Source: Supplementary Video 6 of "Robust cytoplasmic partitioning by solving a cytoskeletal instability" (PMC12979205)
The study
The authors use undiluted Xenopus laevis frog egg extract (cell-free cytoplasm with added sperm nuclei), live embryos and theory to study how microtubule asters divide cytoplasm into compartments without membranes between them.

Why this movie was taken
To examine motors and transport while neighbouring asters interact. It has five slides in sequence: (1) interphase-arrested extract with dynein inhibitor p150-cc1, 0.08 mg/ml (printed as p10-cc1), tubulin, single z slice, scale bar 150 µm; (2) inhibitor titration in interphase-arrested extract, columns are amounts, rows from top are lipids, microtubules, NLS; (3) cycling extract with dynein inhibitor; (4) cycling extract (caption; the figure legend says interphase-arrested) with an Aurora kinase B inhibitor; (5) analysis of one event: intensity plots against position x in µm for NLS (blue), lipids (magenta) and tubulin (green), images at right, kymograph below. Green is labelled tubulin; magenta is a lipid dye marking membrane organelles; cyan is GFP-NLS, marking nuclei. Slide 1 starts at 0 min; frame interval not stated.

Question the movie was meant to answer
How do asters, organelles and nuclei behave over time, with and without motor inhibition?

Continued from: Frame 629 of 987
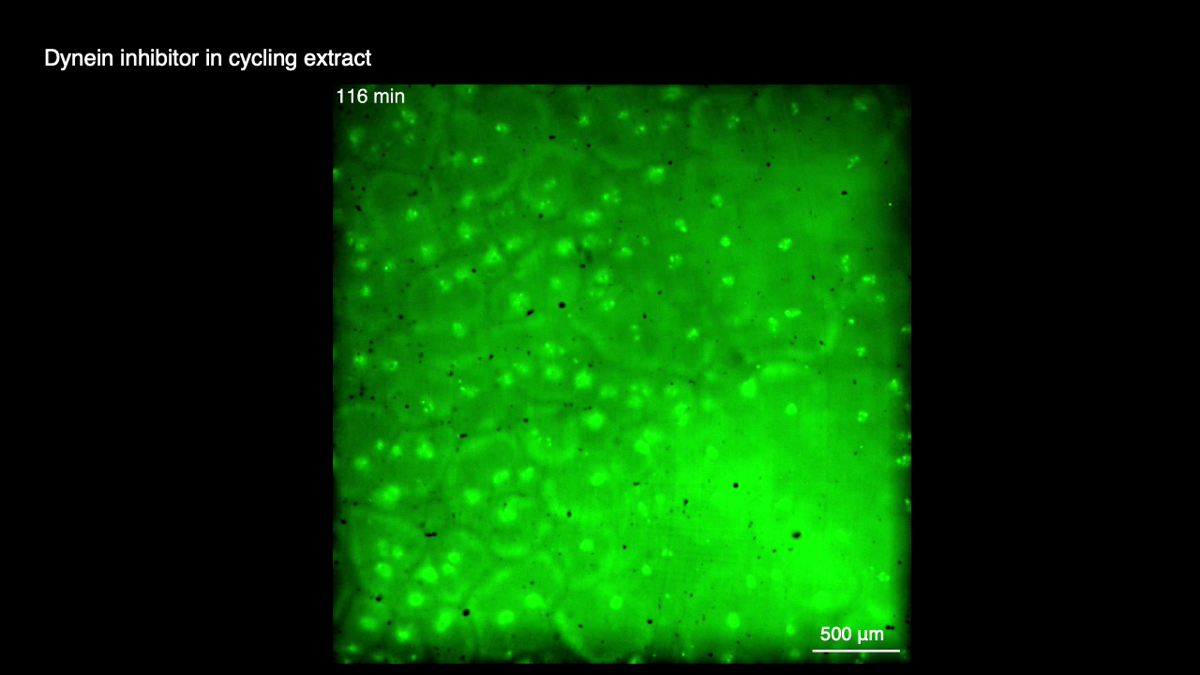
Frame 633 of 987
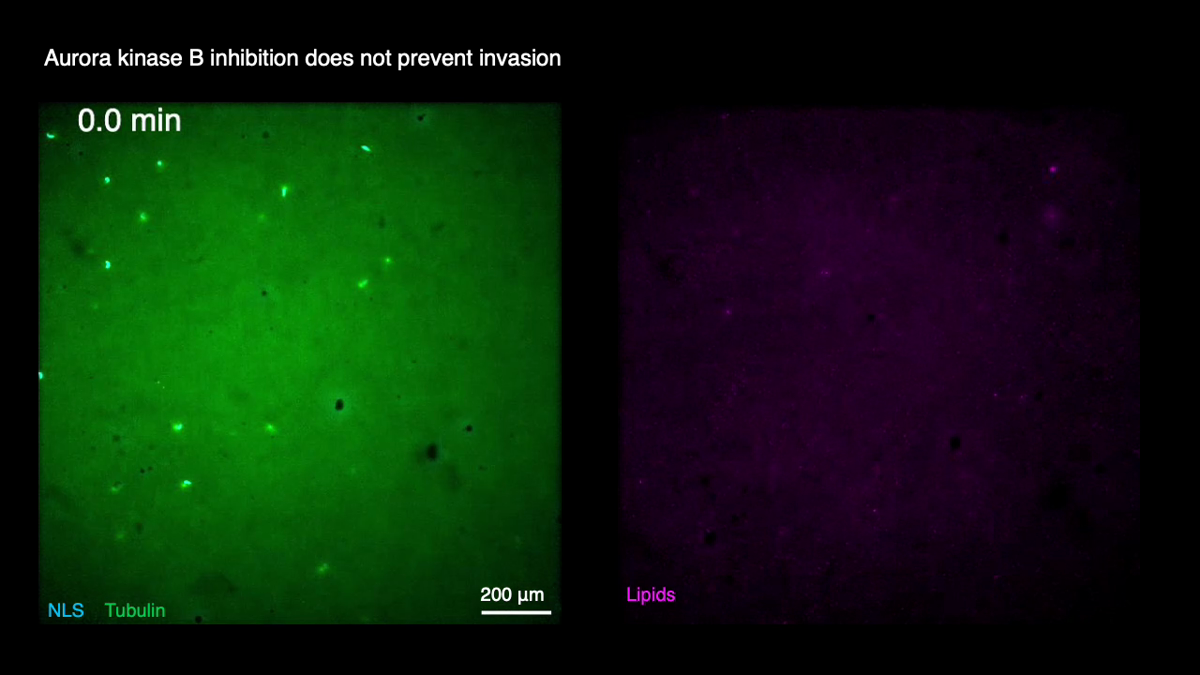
This is a fresh sample with Aurora B kinase inhibited, caught before its asters have grown large enough to meet. In other egg-extract work, Aurora B, as part of the chromosomal passenger complex, helps antiparallel overlaps mature into zones that block further growth [PMC7759381]. Inhibiting it should therefore weaken borders and let neighbouring asters grow into each other.

About fifteen small tubulin foci lie scattered over roughly 1.5 mm, mostly one to a few hundred micrometres apart, in diffuse, probably unpolymerised tubulin. There are no borders and no extensive microtubule arrays yet. Several foci are short rods or commas that also carry GFP-NLS, so they are probably still-compact sperm nuclei with their centrosomes. At this stage, the GFP-NLS could be bound to chromatin rather than imported. Membrane organelles remain almost uniform apart from a few specks, as expected before asters gather them.

The sources disagree on whether this extract cycles; a later collapse of the asters together with release of GFP-NLS from nuclei would favour cycling, whereas microtubule loss alone would not.

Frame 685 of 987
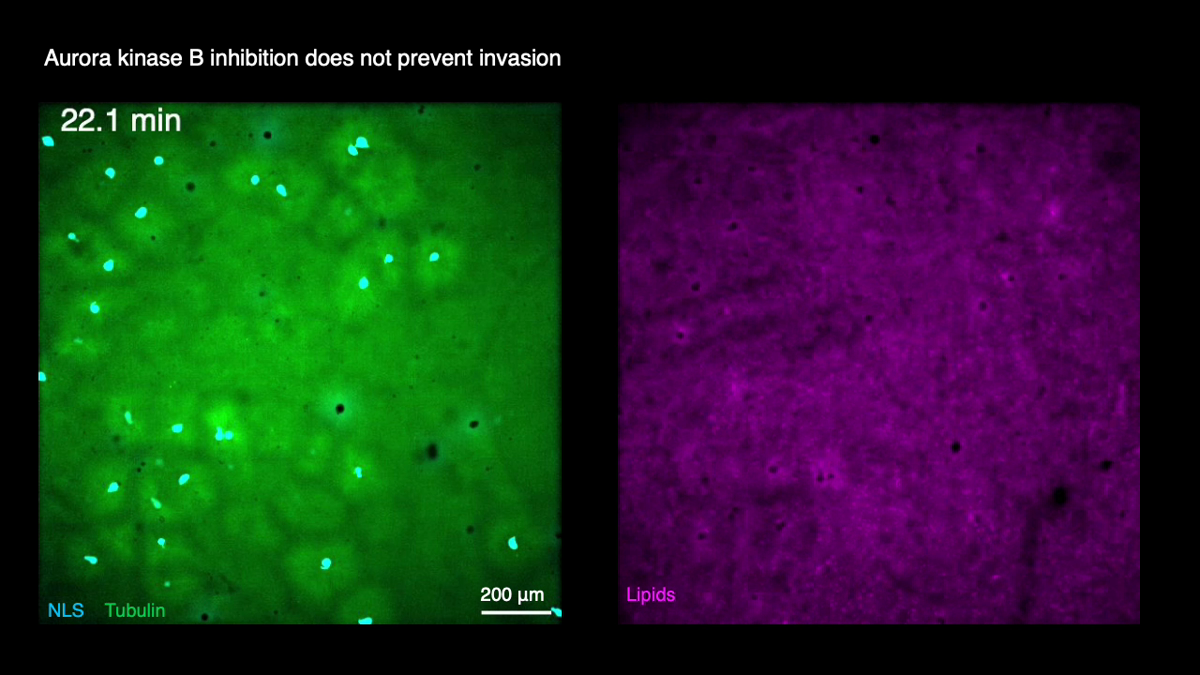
Asters have started growing in earnest and nuclei are importing, so early interphase assembly proceeds with Aurora B inhibited. Tubulin stays largely diffuse until about 10 min. By 16 min asters have formed round halos around many nuclei, and by 22 min several are about 150-230 µm across, some with a brighter rim. Narrow tubulin-poor bands now separate close neighbours in the crowded region. These could be early borders, or simply cytoplasm not yet filled or locally depleted of tubulin, so invasion remains untested.

Sperm nuclei brighten with GFP-NLS from about 6 min and become rounder, up to about 30 µm, which points to true import through a sealed envelope rather than chromatin binding alone. About twice as many are now visible, through import or by settling into focus.

Membrane organelles are only beginning to gather: faint lipid-rich haloes surround some nuclei, which appear as small lipid-free holes. The overall rise in lipid signal is field-wide, so it is not evidence of inward transport. No mitotic collapse has occurred.

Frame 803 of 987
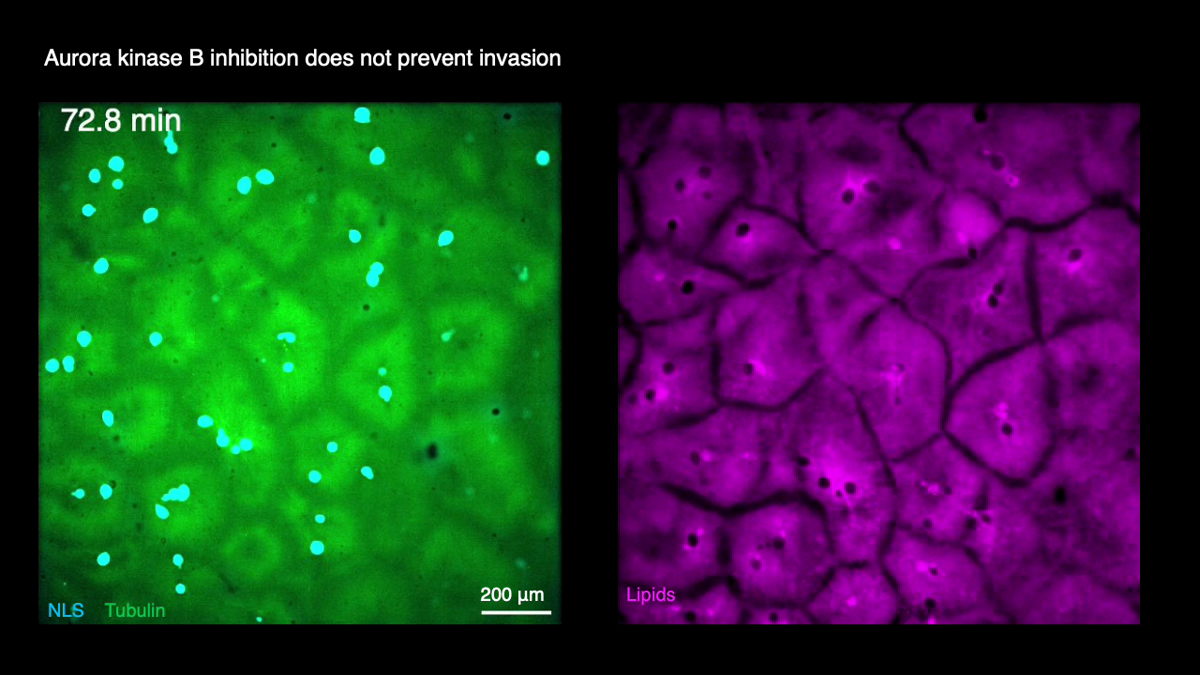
With Aurora B inhibited, the asters still partition the cytoplasm and pull organelles inward, so strong Aurora B activity does not seem necessary for borders. The asters spread through most of the remaining space by about 48 min. Lipid haloes around nuclei intensify while lipid-poor borders, patchy at 31-39 min, lengthen and join into a nearly continuous network of compartments roughly 200-400 µm wide by 73 min. Dynein is probably drawing membranes away from aster edges, which also fits the crowding of nuclei near lipid-rich centres.

Some borders nevertheless fail. A short one between two small lower asters fades after 56 min, leaving their lipids continuous and nuclei closer together, and a broader lipid-poor band beside them, distinct at 42-52 min, is gone by 73 min. This suggests local invasion and fusion, but the slide has no control showing whether the inhibitor makes it commoner.

Nuclei grow to about 40 µm and retain GFP-NLS. Nearly 70 min of import without collapse favours interphase arrest, though a slow cycle remains possible.

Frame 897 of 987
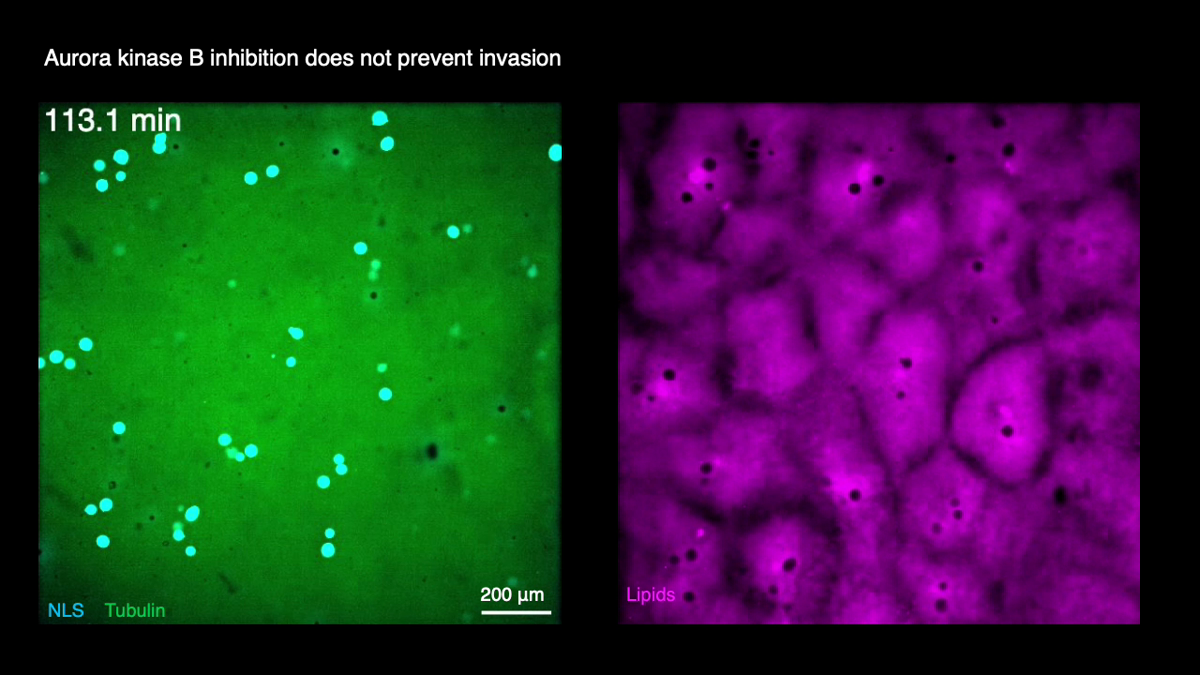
The asters hold their compartments until about 99 min, then lose their microtubule order, and the organelle pattern decays after it. Up to then, lipid contrast between centres and borders mostly strengthens while tubulin haloes slowly weaken, so dynein is probably still drawing membranes inward along a thinning network. No clear new fusion occurs, so this interval adds no evidence for invasion.

Between about 99 and 107 min, the tubulin haloes vanish into a nearly uniform signal across the field. Lipid borders are still recognisable at 107 min but are broad and patchy by 113 min, as membranes spread back without tracks to hold them. This suggests that borders need continued microtubule-based transport, with no lasting barrier of their own.

Most nuclei stay round and rich in GFP-NLS, which argues against mitosis, since envelope breakdown would release it. Ageing or energy depletion of arrested extract is likelier. A few nuclei dim, through leakage or drifting out of focus.

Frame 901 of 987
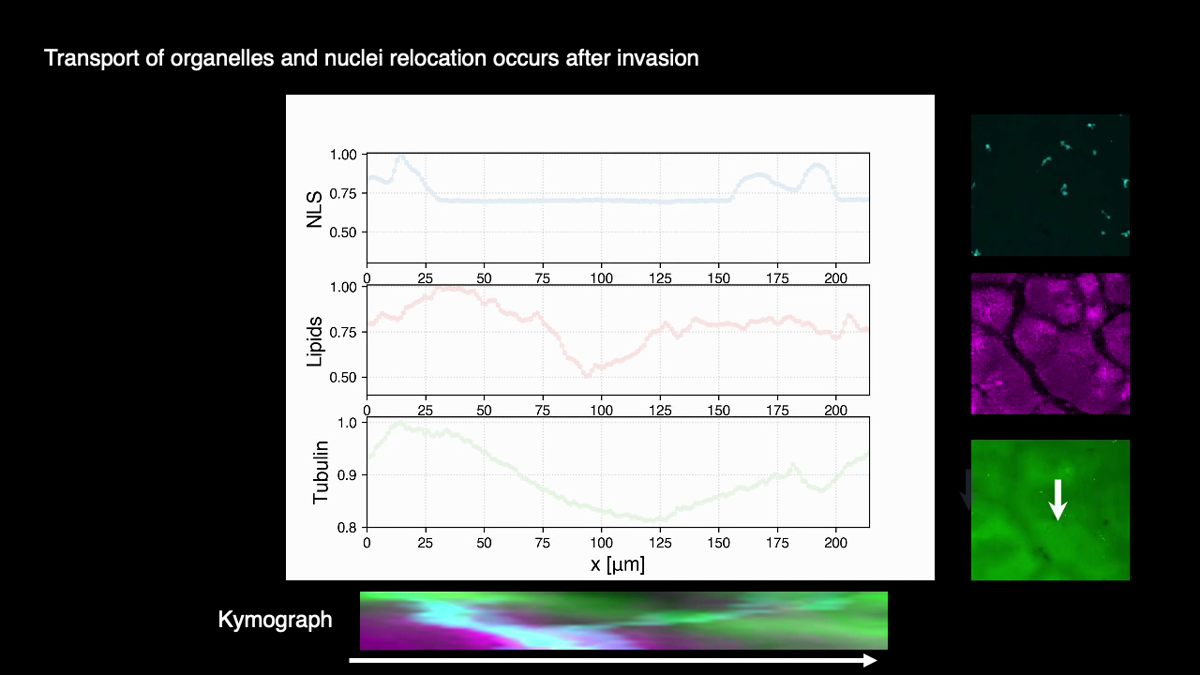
A new example begins before its two neighbouring asters have shared their contents, giving the starting point for asking whether microtubules, membranes or nuclei cross a border first. Membrane organelles are still held in separate compartments: lipids drop to about half their maximum near 93 µm, between nuclei near 14 µm on one side and 167 and 192 µm on the other.

Tubulin falls only about 20%, in a broad trough lowest near 125 µm, probably because unpolymerised and out-of-focus tubulin fills in the gap. Its minimum lies some 30 µm beyond the lipid minimum, toward the paired nuclei. The first aster's microtubules may already extend past the organelle border, but one blurred profile cannot establish invasion.

The kymograph already summarises the outcome: nuclear tracks converge if time runs downward, though its time axis is unlabelled. Dynein pulling along shared microtubules could do this. The profiles must now show whether tubulin fills the gap before lipids and nuclei move.

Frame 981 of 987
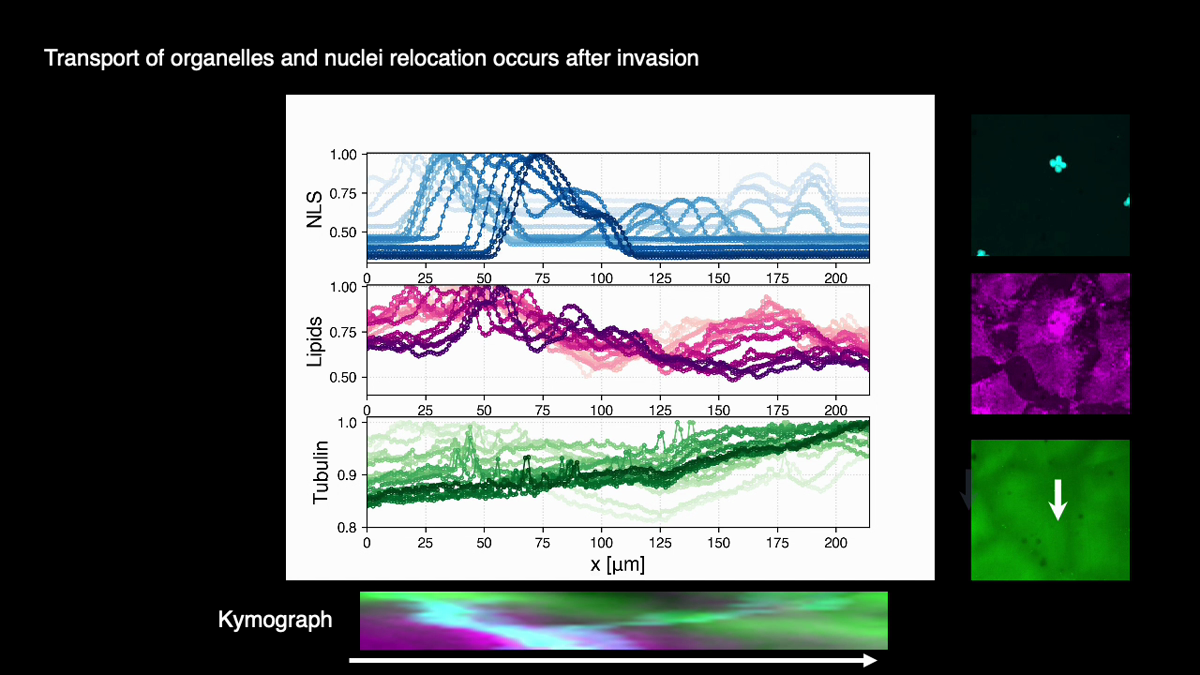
The two asters join their microtubule networks first; then the invaded compartment gives up its nuclei and membranes. The tubulin trough near 125 µm fills more than halfway while the lipid gap near 100 µm is still deep and the far nuclei remain around 160-190 µm. Those nuclei then travel to about 120-145 µm and finally to about 100 µm, joining the first group, which itself shifts late from about 35 to 75 µm. The images show the result as one four-lobed cluster, but they run ahead of the curves: the nuclei already touch there while the newest profile still keeps them about 90 µm apart, so only the profiles give the order.

The lipid gap meanwhile shallows and shifts to about 125 µm, and lipids beyond it later fall from about 0.8 to 0.55, so the old border ends as a slope down from one lipid-rich centre. Dynein pulling along shared, realigned microtubules would explain both movements.

This order supports invasion before transport, and the nuclear tracks confirm that the kymograph runs downward. However, each tubulin profile is scaled to its own maximum, bulk flow could contribute, and one event without a dynein-inhibited comparison cannot identify the motor.

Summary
Asters partition frog egg cytoplasm by growing until they meet. Dynein then appears to gather membranes and nuclei at their centres.

With 0.08 mg/ml p150-cc1, dozens of tubulin foci at 0 min pooled into a few large territories by about 52 min. In the titration, control asters had lipid compartments by 12 min and grouped, growing nuclei by 40 min. Inhibited samples still formed tubulin borders, which broke up by 40 min at 0.03-0.07 mg/ml; lipids gathered weakly, and nuclei stayed small and scattered.

In cycling extract, inhibited asters collapsed in a fast sweep at 13-17 min, opened as rings by 32 min, and rebuilt thin-bordered polygons by 70-77 min. A second collapse began at about 112 min on the side that had gone last.

With Aurora B inhibited, asters still made a nearly continuous compartment network by 73 min, though a few borders faded after about 52 min. Microtubule order vanished at 99-107 min and lipid borders decayed afterwards.

In the final event, tubulin bridged the gap before nuclei and lipids crossed.

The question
The movie answers this partly. Organelle gathering clearly depends on dynein: control and inhibitor columns differ from the start (frames 213-275). Nuclear clustering fails too, but late, small nuclei confound that. Borders form with p150-cc1 (frames 63-275), even after an apparent mitosis (frames 393-511), and neighbours also merge in both control and inhibited samples, so neither step needs strong dynein activity. Residual dynein is possible, the 0.08 mg/ml column repeats the first slide's sample, and the cycling slide lacks a matched control.

The profiles show microtubules joining first, then nuclei and lipids relocating (frames 901-981), but this is one event without an inhibited comparison. The Aurora B slide's title says invasion is not prevented. The frames show borders forming and one probable local fusion (frames 685-803), but cannot tell whether invasion is commoner than normal.

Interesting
1. Partly inhibited asters collect thin lipid lines along tubulin-poor borders from about 8-16 min (frames 225-275). Weakened dynein may unmask kinesin-driven outward transport, but the cause is only a guess: p150-CC1 stopped ER movement both ways in other extract [PMC7759381], and control gaps later hold scattered lipid specks, so membrane may simply be stranded there. Adding a kinesin-1 inhibitor should remove the lines only if kinesin makes them.

2. Inhibited nuclei stay rod-like and small while control nuclei enlarge (frame 275). Dynein may deliver membrane needed for nuclear growth. I am moderately confident, since delayed sperm remodelling or poor import would look similar. Measuring import rate and nuclear size, with extra purified membranes added, would separate these.

3. Dynein-inhibited arrays open as hollow rings enclosing several foci at 28-32 min, then fill in by about 51 min (frames 363-511). In the study's uninhibited cycling extract, similar bodies go straight to filled polygons in an early cycle, yet later cycles also show several foci around sparse centres. Unopposed outward sliding could empty the rings, but I am unsure. A matched uninhibited control, with plus-end tracking and speckle imaging, would distinguish growth from sliding.

